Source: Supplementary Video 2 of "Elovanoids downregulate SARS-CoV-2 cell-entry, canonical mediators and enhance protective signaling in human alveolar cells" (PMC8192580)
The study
The authors use primary cultures of human lung alveolar cells (a mixture of type I and type II pneumocytes, ciliated cells and club cells) to test whether lipid mediators called elovanoids, and their fatty acid precursors, affect entry of the SARS-CoV-2 spike receptor-binding domain and infection by the virus.

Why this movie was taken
Cells at confluence were exposed to SARS-CoV-2 (1000 TCID50) for 1 h at 37 °C, then the virus was removed and the medium replaced. The plate was followed in a real-time instrument that records electrical impedance, with images taken for visual confirmation. The video legend mentions no lipid treatment. This is a single bright-field view of the same spot, with no fluorescent marker, so nothing in the image labels infected cells or virus. One image was taken every hour and the movie plays at 2 images per second; the file has 33 frames. No clock or scale bar is visible in the first and last frames, and the delay between infection and the first frame is not stated.

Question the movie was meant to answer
How do the cells of a confluent alveolar layer behave over time after exposure to the virus?

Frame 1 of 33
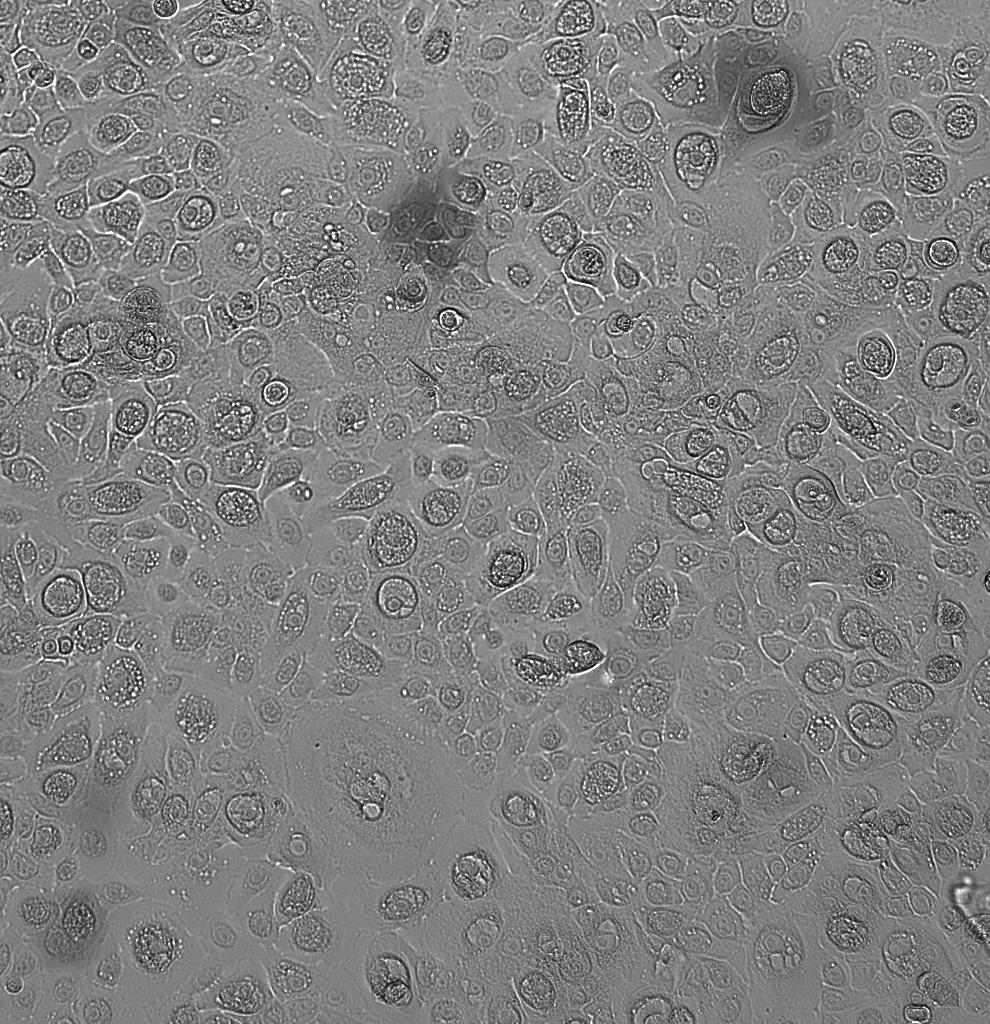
This is a cultured sheet of human lung alveolar epithelium, recently exposed to SARS-CoV-2. In the lung, broad, thin type I cells carry gas exchange, while compact type II cells make surfactant, store it in lamellar bodies and can replace type I cells. Club and ciliated cells normally belong to the airways. From other work, the viral spike binds ACE2, host proteases such as TMPRSS2 prime it for membrane fusion, and type II cells are a main alveolar target. The experiment asks whether the layer holds together after exposure. Impedance follows this because attached, tightly joined cells obstruct current, and rounding or detachment lowers it.

For now the sheet is essentially confluent and attached: cells meet along continuous borders, and most nuclei have clear outlines. The population is very uneven, with small polygonal cells packed around a few enormously spread ones. Many cells hold refractile granules around the nucleus, which could be lamellar bodies, lipid droplets or stress vacuoles; shape alone cannot assign cell type. A few compact, bright-rimmed round cells and a coarse granular patch in the close-up suggest some cells are already dying or, for the round ones, dividing. Neither can be attributed to virus, since infection is unlabelled and there is no earlier frame.

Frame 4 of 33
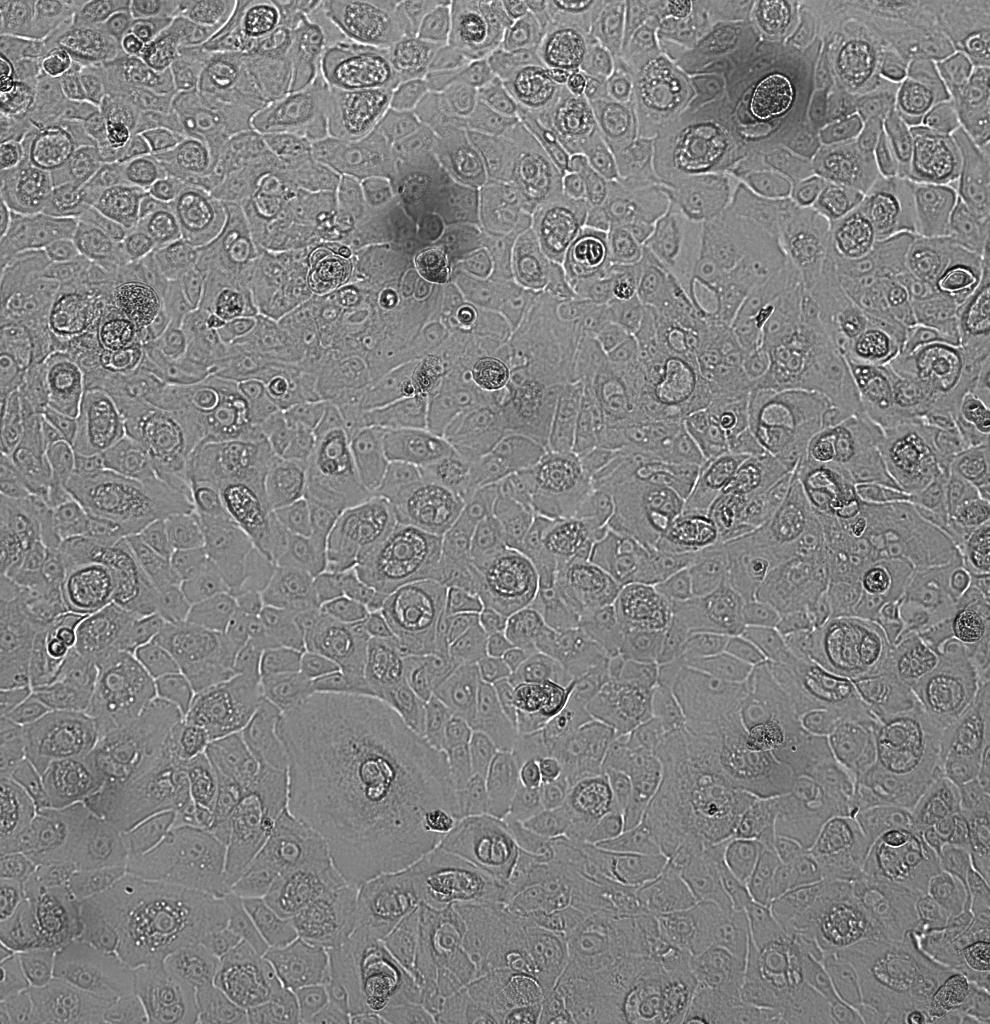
The sheet stays attached and continuous over these three hours, while cells rearrange and flatten within it. Many granular cells now look smoother and thinner, with sharper polygonal borders; the giant spread cell keeps its place with a clear margin. Recovery and respreading after the medium change could explain this, though a focus shift may add to the sharper borders.

Alongside this, scattered cells look stressed. Several develop or enlarge pale compartments that press the remaining contents into a crescent, probably fluid-filled vacuoles, though a neighbour lying over or engulfed by the cell could look similar. Compact dark bodies also appear, including one at the giant cell's edge, probably dying cells or their fragments. One condensed round cell in the close-up stays round throughout, longer than mitosis usually lasts, which favours death over the division I allowed earlier. With no gap beside these bodies, neighbours appear to be maintaining cover. Infection, handling stress and normal culture turnover all remain possible causes.

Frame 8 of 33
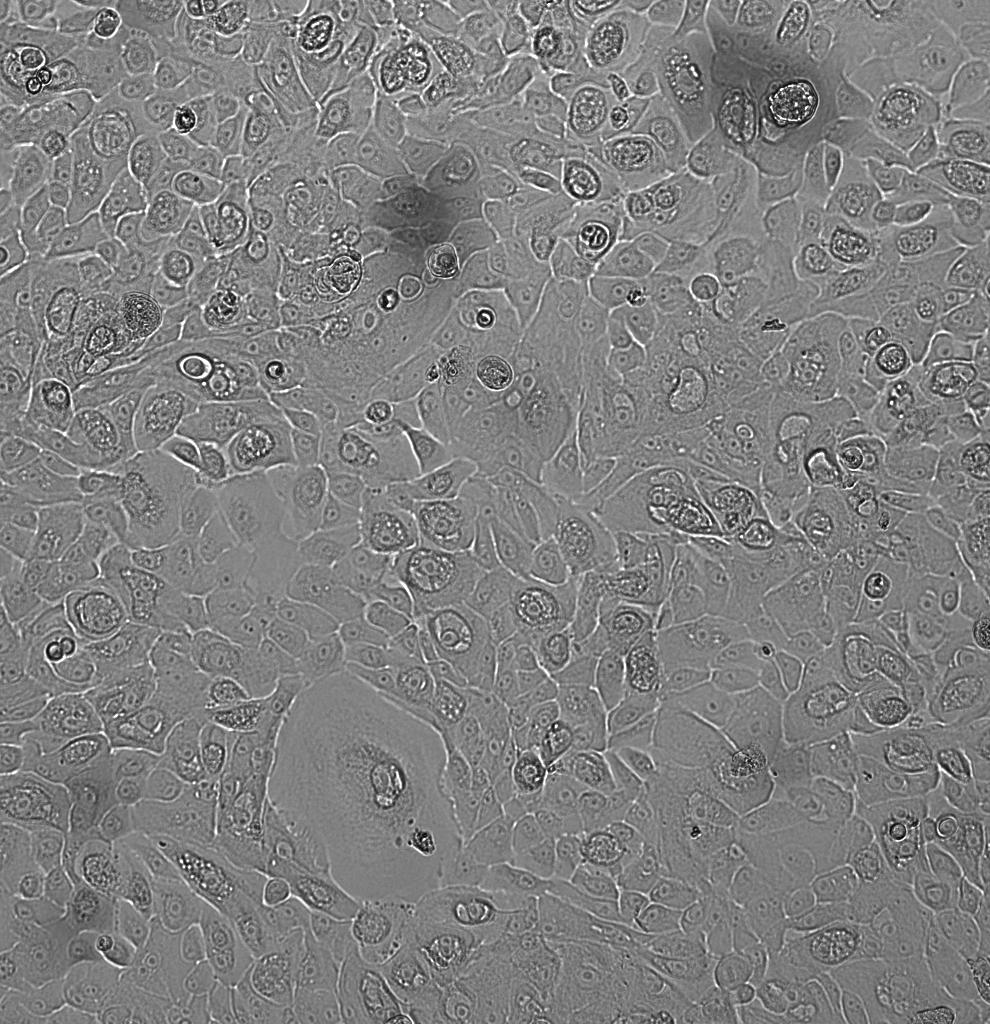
The epithelium is behaving as a mobile but cohesive sheet in which cells also divide. Over these four hours small cells slide, stretch and exchange neighbours while their borders stay closed, so junctions and attachments are probably being remodelled as the cells move rather than lost. In the close-up, a smooth cell rounds into a figure-eight at frame 6; an hour later a rounded body and a flattened cell with a clear nucleus lie side by side, and by the next hour they have moved apart. That sequence fits cytokinesis and respreading of one daughter. The giant cell advances its thin margin beyond the dark body that sat at its edge, which now lies within its outline; the cell has probably spread beneath this debris or begun to engulf it.

Damage remains local. Condensed round cells persist, and dark fragments linger, so clearance is slow. Most pale compartments hold nearly the same form, but a small bright-rimmed one beside a vacuole-rich cell swells steadily, as fluid entry into a vacuole or an engulfed body would explain. A smooth round cell newly seen in the last frame could be entering mitosis or dying. There is no spreading lesion; from other work, infected cells can produce virus well before they visibly deteriorate, so intact cells may still be infected.

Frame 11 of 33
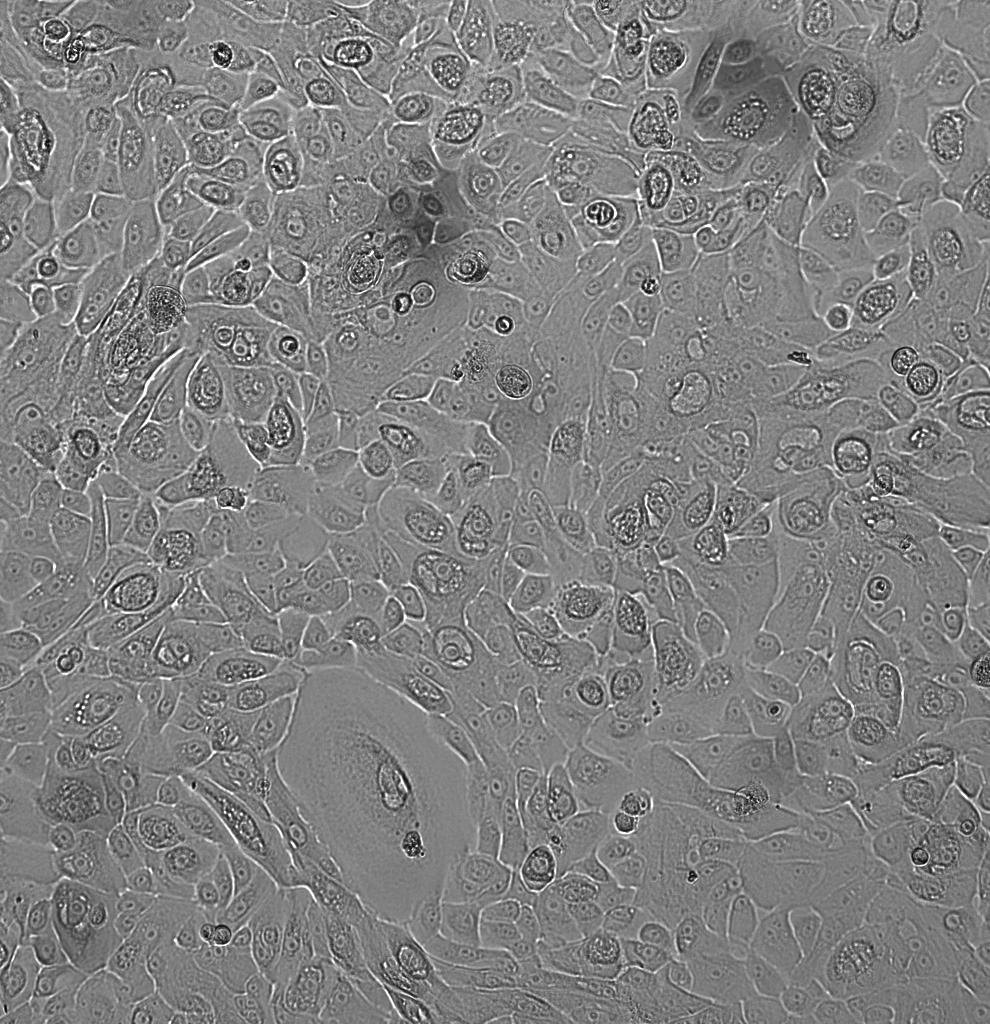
Cell renewal and rearrangement are probably running side by side, with the sheet remaining largely closed. The smooth round cell I left undecided has gone with no evident debris. A similar cell beside the shaded patch rounds up at hour 9 and is no longer round an hour later, with compact small cells nearby. This brief rounding fits mitosis and reattachment better than death, though chromosomes and daughters are not resolved. Another rounded cell, near the pale, smooth area in the close-up, becomes two dark lobes with a ruffled, bright rim within the hour, which fits cytokinesis with blebbing better than fragmentation, though neither is settled. A new cluster of small spheres right of the giant cell could be either.

Above that cluster, a granular cell becomes ringed with small beads at hour 9 and is still ringed an hour later, as a contracting cell would look if it left retraction remnants or blebbed. The large bright-rimmed compartment shrinks within an hour and then stays small, suggesting fluid loss or digestion of engulfed material, unless focus changed. Neighbourhoods drift in different directions while the giant cell stays put, so this is tissue movement. Such turnover occurs without infection too; no viral lesion is recognisable.

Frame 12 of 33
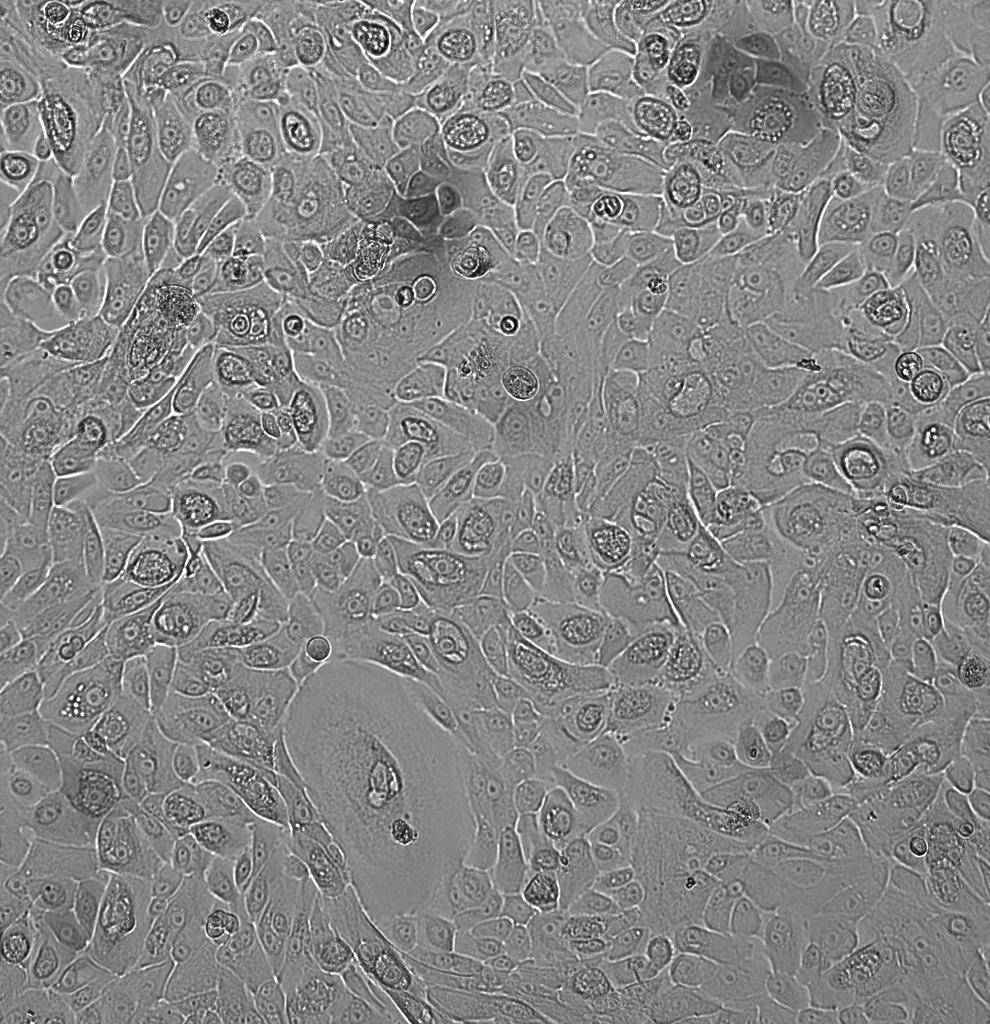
The sheet is still renewing and rearranging itself, with no general loss of attachment. The two-lobed cell near the pale, smooth area gives way to two equal, smooth, touching cells close by. Rounding, splitting and smoothing over successive hours fit cytokinesis well, although the hour between images leaves some uncertainty about the identity of the pair. The small-sphere cluster right of the giant cell has also dispersed into a closed patch of small cells, again compatible with daughters respreading. The granular cell above it that was ringed with beads is now probably the smooth-edged one in its place, so such beading can be a reversible contraction. A smooth round cell has newly appeared at the giant cell's upper border, possibly entering mitosis.

Around the close-up pair, neighbours shift together and small cells fill much of the pale wedge, so migration probably helps maintain cover. Older condensed bodies persist, including the one within the giant cell's outline, while that cell stays spread. Some death therefore remains likely, but division can mimic it here, and neither process identifies infection.

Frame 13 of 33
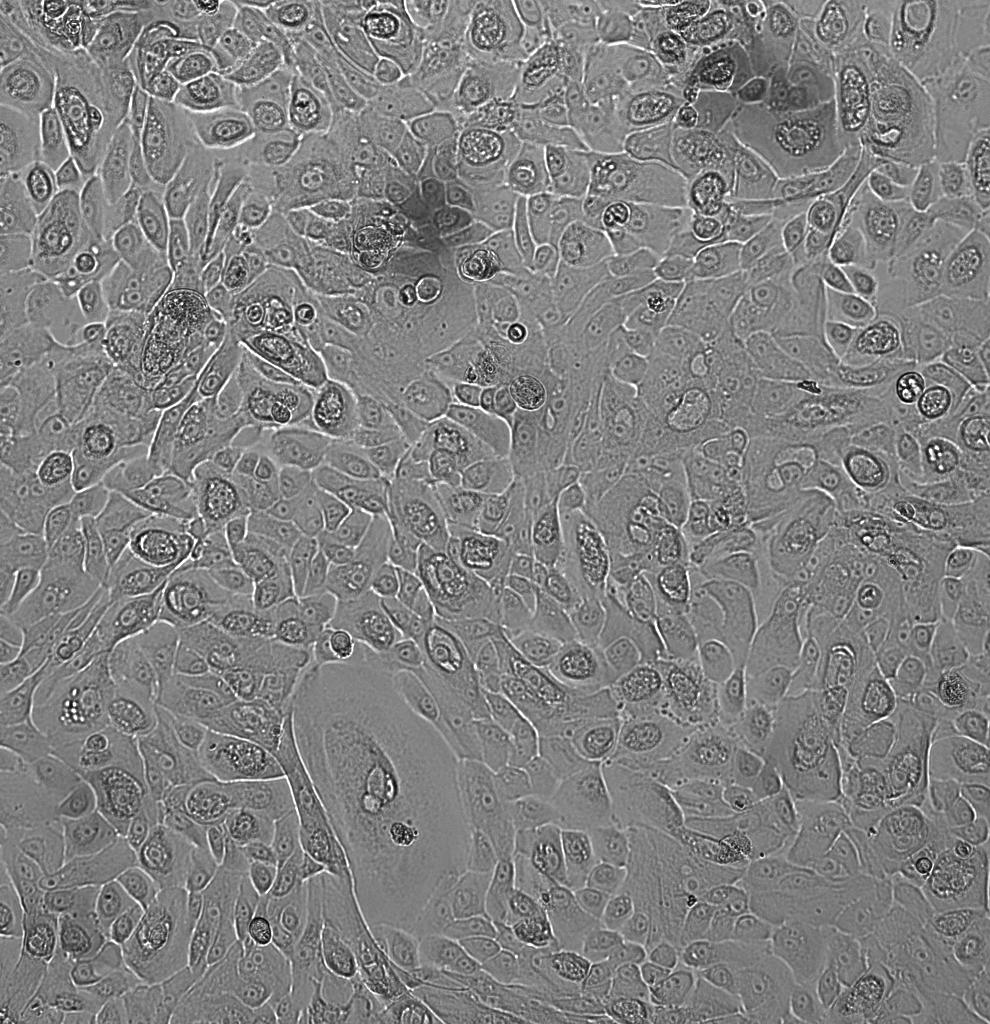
The sheet is pulling itself into new shapes without opening. Above the granular patch, several cells narrow into slender strands, and below it one becomes a bright-edged spindle, while cells along the giant cell's left flank draw into a straighter, thinner band. This suggests tension carried through junctions and actomyosin, with neighbours stretching as others move, though force is not measured. The patch itself gains a smooth, rounded outline, probably a damaged cell or clump contracting or being enclosed by neighbours.

Near the pale wedge, what appears to be the rounded pair from an hour ago now lies as two small, flatter cells with visible nuclei, which strengthens the case for division. The round cell at the giant cell's upper border has become lumpy inside, so mitosis and early death both stay open. Nearby, small dark bodies gather against a cell below the patch, perhaps debris being engulfed. Damage remains scattered, with no spreading lesion and nothing that identifies infection.

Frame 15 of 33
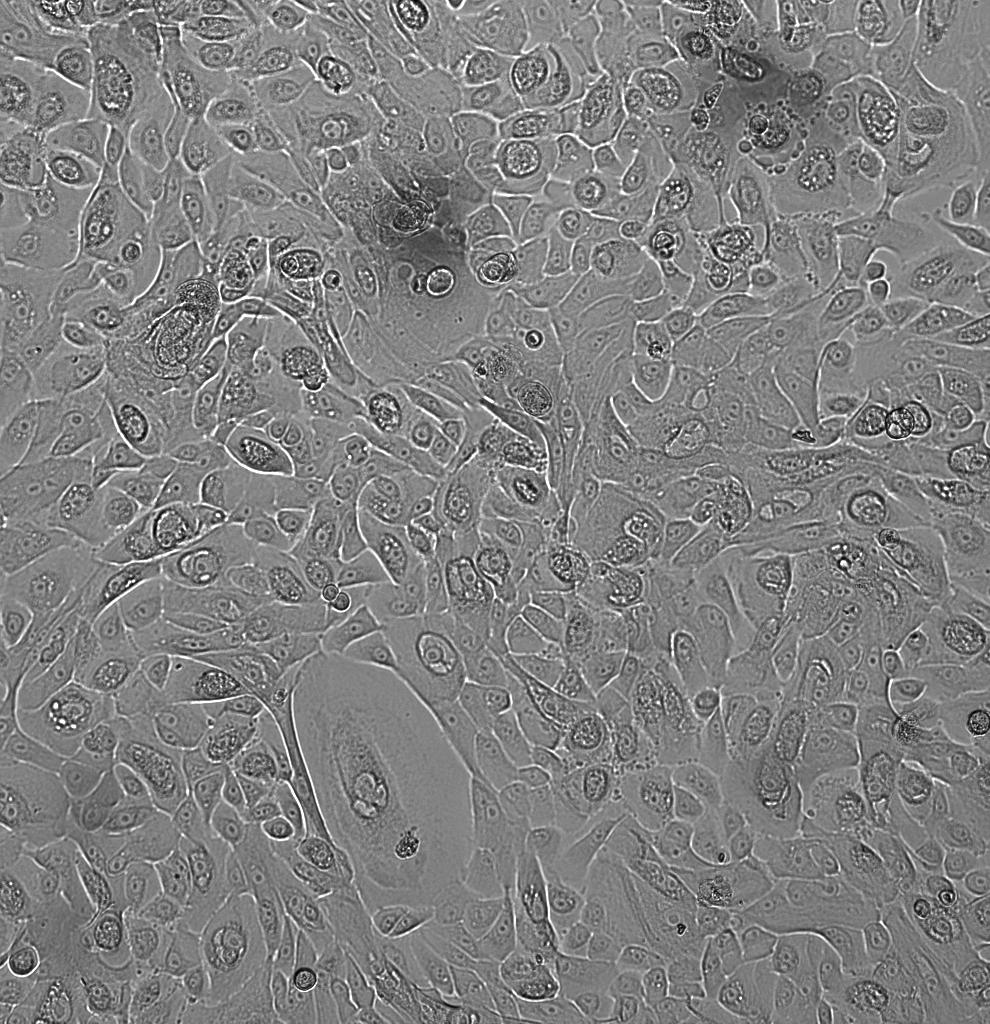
Granular cells are contracting hard in places, and some may be dying, while the sheet stays closed. Beside the upper-right shaded patch, a compact dark cell becomes ringed by small spheres. Blebbing and breakup could look like this, but so could shed vesicles or retraction debris, and a similarly ringed cell lost its beads within about an hour earlier in this sheet. Near the right edge, a granular condensed body shrinks into a star-shaped knot as surrounding borders pucker toward it. In other epithelia, neighbours expel or engulf dying cells using actomyosin, which could explain the puckering here, as could contraction of the cell itself.

In the close-up, the bright spindle has thinned into an arched bundle beside the granular patch, which extends my reading of tension, while another granular cell stretches into a spindle below. The patch separates into a small cap and a larger oval body, perhaps two damaged cells.

The round cell above the giant cell becomes two small touching spheres. This suggests late division, but some three hours of rounding leaves fragmentation possible. The losses remain scattered, and none can be tied to virus.

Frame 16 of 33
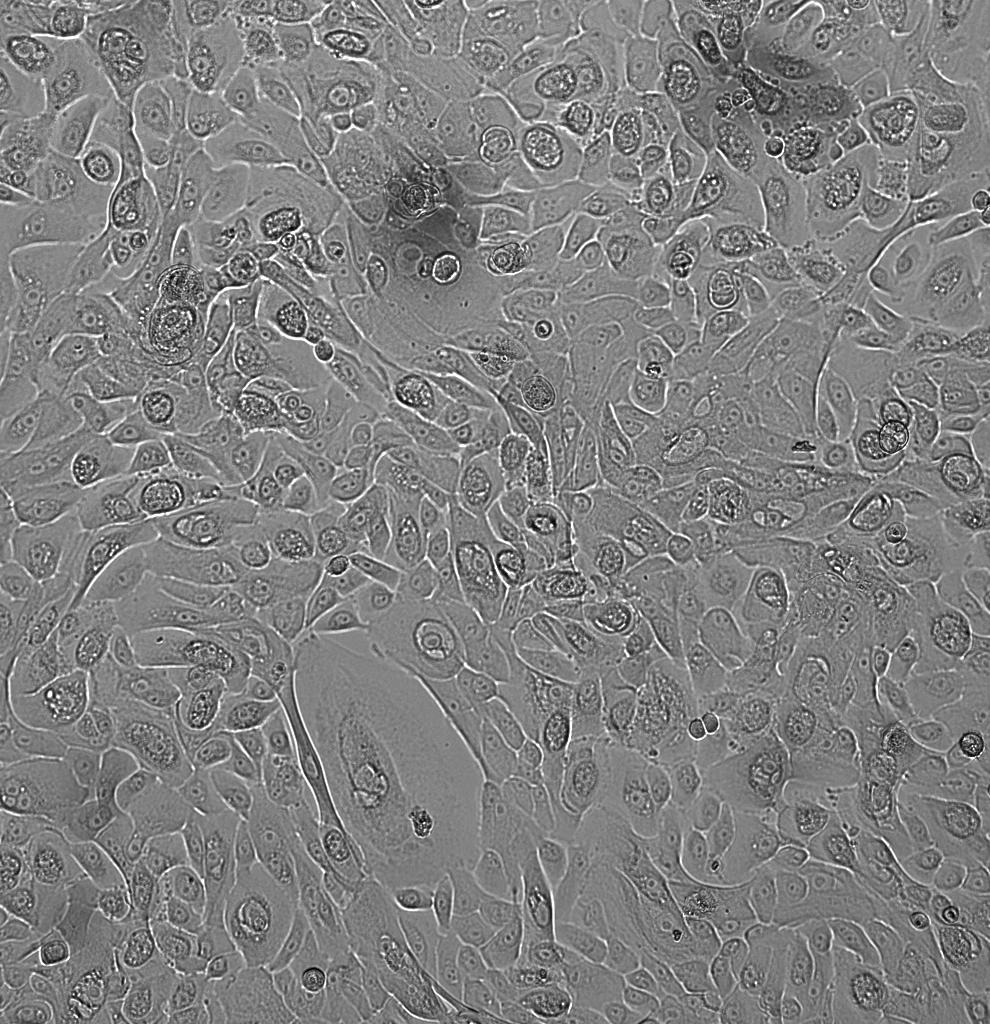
Contraction in the sheet is proving reversible, so several sharp shapes from an hour ago were passing states rather than steps toward loss. In the close-up, the granular cell that had stretched into a spindle is broad again with a ragged lower edge, and the thin arched bundle has widened into recognisable cells. Actomyosin tension has probably eased or shifted as neighbours crawled. The star-shaped knot near the right edge is now a rounded granular body and its puckered borders have slackened, so my reading of neighbours expelling it is weakened.

Division looks likely right of the giant cell, where a compact round cell is replaced by two touching spheres of equal size.

Damage continues locally. The two parts of the granular patch round up and separate further, and the lumpy cell beneath the arch now trails two small spheres, either blebs, fragments or attached neighbours. Above the giant cell, a single lumpy body now sits where the two small spheres were, which favours death or fragmentation over division there, unless one daughter has already flattened. The layer stays closed, with no recognisable viral lesion.

